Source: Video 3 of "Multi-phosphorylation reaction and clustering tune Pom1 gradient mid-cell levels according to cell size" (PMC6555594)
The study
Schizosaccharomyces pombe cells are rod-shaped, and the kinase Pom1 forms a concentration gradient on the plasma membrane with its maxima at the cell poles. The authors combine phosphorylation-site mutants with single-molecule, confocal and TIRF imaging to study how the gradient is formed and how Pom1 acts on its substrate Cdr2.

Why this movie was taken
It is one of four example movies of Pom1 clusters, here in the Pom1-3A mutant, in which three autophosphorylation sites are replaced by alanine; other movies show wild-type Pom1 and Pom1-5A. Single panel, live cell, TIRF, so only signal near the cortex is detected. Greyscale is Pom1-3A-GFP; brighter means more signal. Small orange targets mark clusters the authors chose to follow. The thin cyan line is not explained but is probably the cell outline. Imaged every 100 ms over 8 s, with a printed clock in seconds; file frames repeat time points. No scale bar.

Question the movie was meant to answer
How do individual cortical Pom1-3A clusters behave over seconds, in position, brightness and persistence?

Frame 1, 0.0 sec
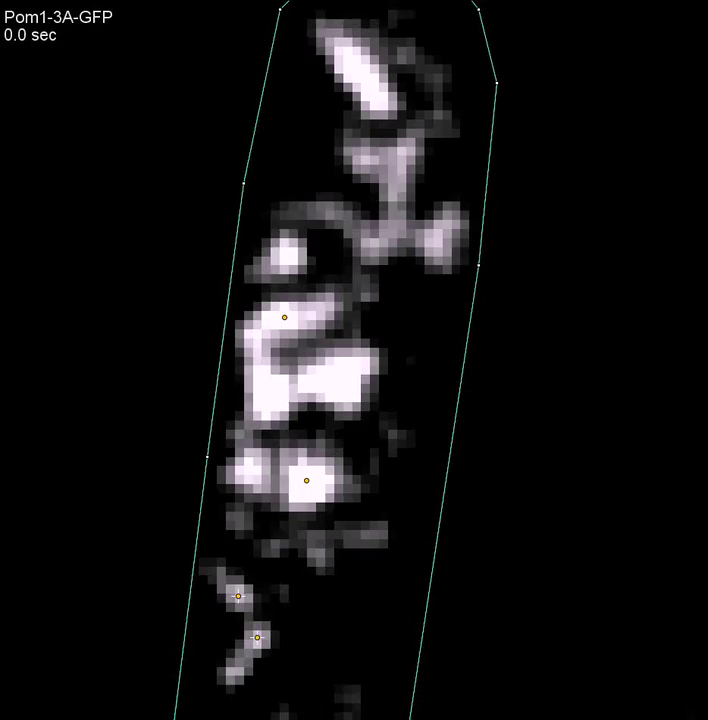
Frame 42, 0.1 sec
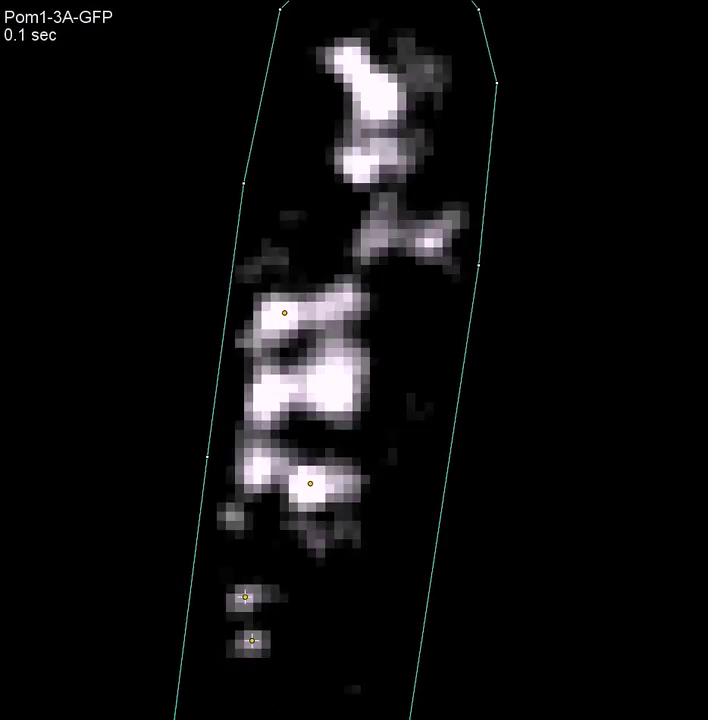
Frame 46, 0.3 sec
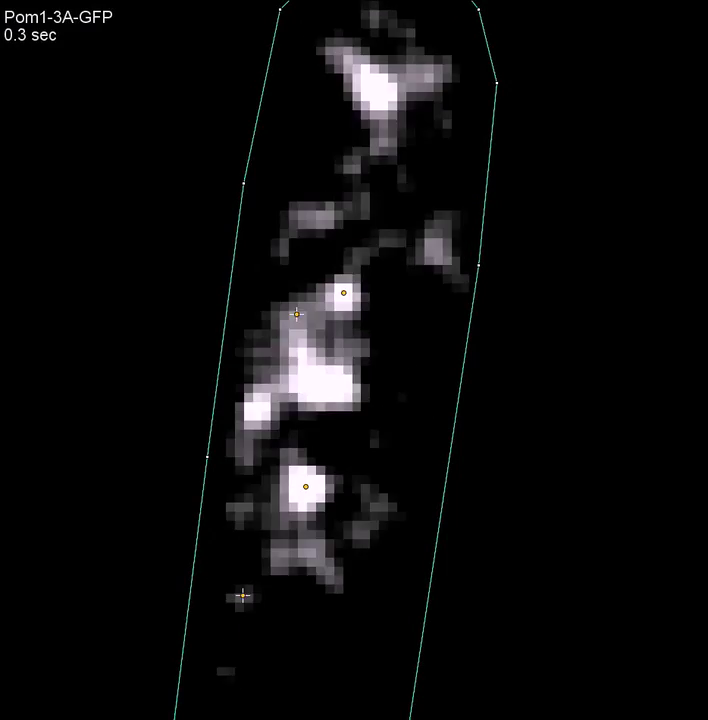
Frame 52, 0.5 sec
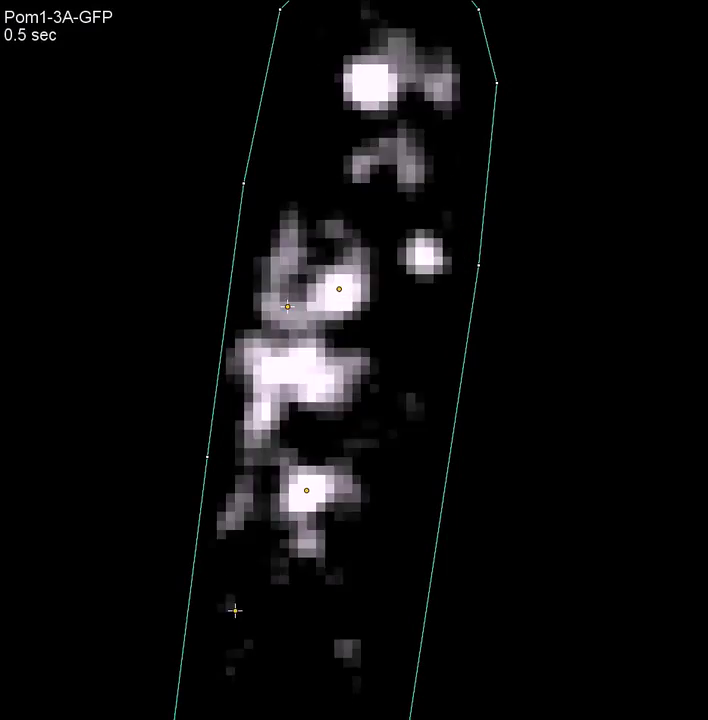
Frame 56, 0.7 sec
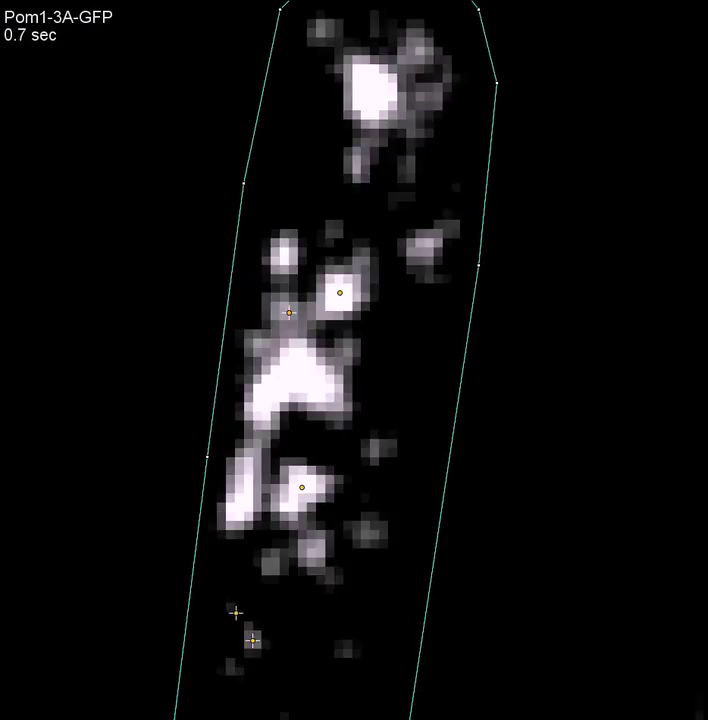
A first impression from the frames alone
One assembly keeps satellites at nearly fixed positions that empty and refill around it. Seen: as well as the nearly immobile core, signal recurs at three places around it. One on the flank side is clear at 0.0, 2.3, 3.3, 3.7, 4.2 and 4.9 s. One toward the opposite flank recurs within about two camera pixels at 1.5, 2.1, 2.3-2.4, 2.7, 3.0, 3.6 and 4.2 s. One on the mid-cell side recurs at 1.3, 2.3-2.4, 3.0 and 3.7 s. At 2.1-2.7 s arms join some of them to the core, and at 4.2 s the flank satellite is bright while the core is dim. Inference: the membrane or cortex may offer a fixed local pattern of capture sites or small compartments among which Pom1-3A exchanges, rather than free clusters splitting at random. Cortical ER contacts, eisosomes or lipid domains are possible causes, but none is labelled here. The notes treated these lobes one at a time and did not report the recurring geometry.

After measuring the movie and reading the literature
Flickering kinase patches stay put, cell-wide
In one cell, two of three faint patches of the kinase Pom1 beside a bright patch stay within a pixel or two for seconds, but patches elsewhere in that cell and in three other movies do the same, which fits long-lived flickering clusters better than a special ring of docking sites.

What cannot be tested comes first. These are clipped display movies without a cortical marker, so neither true emptying of a site nor a cause (ER contacts, eisosomes, lipid domains) can be shown. The geometry concerns one core in one cell.

Pom1 sits on the fission yeast membrane in clusters. The first reader saw faint spots returning at three places around a bright Pom1-3A cluster and proposed a fixed set of docking sites.

I rebuilt all 81 time points. Two of three satellites hold position, each with an unbroken 1.8 s run. The third, toward mid-cell, is as scattered as my search radius allows and merges with the core. The near-flank site often keeps residual signal when no spot is called; the opposite one does reach the display floor. Stills therefore broke up persistence into apparent refilling. A bridge to the opposite flank exceeds 20 grey levels in only 3 of 42 time points, to the near flank in 35. No spot lies outside the cell.

Recurrence is real: 4 of 4 movies exceed density-jittered data. It is not special to this core. The rest of the cell recurs as strongly, and six sites away from the core are occupied for at least half of the time points from 0.8 to 4.9 s.

Sites, or clusters that stay? The chance of return falls from about 0.6 to 0.02 per frame after 0.7 s dark. Simulated confined emitters that never empty, seen through a clipped display, give similar curves, though their field was sparser and their first-frame return too low. After 0.6 s dark, 50 of 145 spots returned in the four movies, two to four times the displaced rate, but only 2 of 7 around this core. Gap signal was higher before a return than when none came in 4 of 4 movies, yet not above displaced points in 3 of 4. Exchange with the core is unproven: near flank within chance, opposite flank -0.49 at 0.2 s lag and +0.41 at the reverse 0.4 s.

The source paper already reports flicker, lifetimes over 8 s and one same-location reappearance. Its Figure 6 shows Pom1 rising and falling at fixed spots, at Cdr2 nodes and beside them alike. The companion paper, passages opened, reports clusters confined in submicron corrals. This is a further case of confined, persistent Pom1 clusters. What remains as new is a count of same-place returns; the mechanism is untested.

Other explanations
(1) Fixed capture sites or membrane compartments that truly empty and refill: about 12%. The tests it needs (unclipped data, a cortical ER or Pil1 marker) cannot be run here. For: after at least 0.6 s dark, return within 1.5 px in 11/27 (3A), 8/27 and 12/31 (wild type), 19/60 (5A), against 10%, 12%, 17%, 11% at displaced points; flat displacement curves of about 1-1.8 px^2 (truncated by selection). Against: around this core only 2 of 7 (null 10%); never-emptying emitters reproduce the return curve; excess vanishes by 2.3-3.0 s in 3A (0/187) and at 1.6-2.2 s in Video 1 (0/192).

(2) A geometry organised by this core with exchange: about 4%. Against: recurrence no stronger than elsewhere; zero-lag core correlations -0.06 and -0.28 (flanks), 0.29 (mid). For: near flank bridged to the core in 35/42 v 0-4/42 for other pairs (saturated core spread may explain it). For, weakly: opposite flank v core r = -0.49 at 0.2 s lag, above the shifted-window median of 0.27, but +0.41 at the reverse 0.4 s lag; near flank within chance. Core saturation limits this.

(3) Random positions in the density envelope: under 2% as the whole explanation; it may describe the mid-cell lobe.

(4) Hot pixels, diffraction tail, drift: under 3% (spacing argument is inference).

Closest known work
PMC6524964 (companion paper, passages opened): nearest. Pom1-mNeonGreen clusters in TIRF 'diffuse randomly in submicron patches of cortex', with corral-like displacement in cells but not on synthetic bilayers. Same: confinement to small patches. Differs: follows a cluster within one binding; passages read do not test return after darkness or the 3A allele. Left as new: the count of same-place returns after dark gaps, in four movies.

PMC6555594 (source, opened): same-place reappearance as an anecdote and fixed-spot traces in Figure 6; no return statistics.

PMC3322162 (not opened, abstract): cortical ER and endocytosis sites in budding yeast; an analogy only.

PMC11449445 (not opened, abstract): fission yeast ER-membrane contacts; no Pom1 in the abstract portion shown.

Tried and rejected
Density-matched random positions (rejected). Hot pixels and out-of-cell noise (rejected). Core-specific recurrence (not stronger near core). Core-satellite exchange, zero lag and lagged: near flank within chance, opposite flank ambiguous. Lower detection threshold, 15 for 25: returns similar, so the threshold alone does not create them, but black clipping limits this. Gap residual signal: favours survival when returned and unreturned gaps are compared, not when compared with displaced points. Flicker simulation: right shape, too sparse a field. Pixel size from the scale bars: panels disagree. Literature searches found nothing closer (titles and abstracts of open papers only).

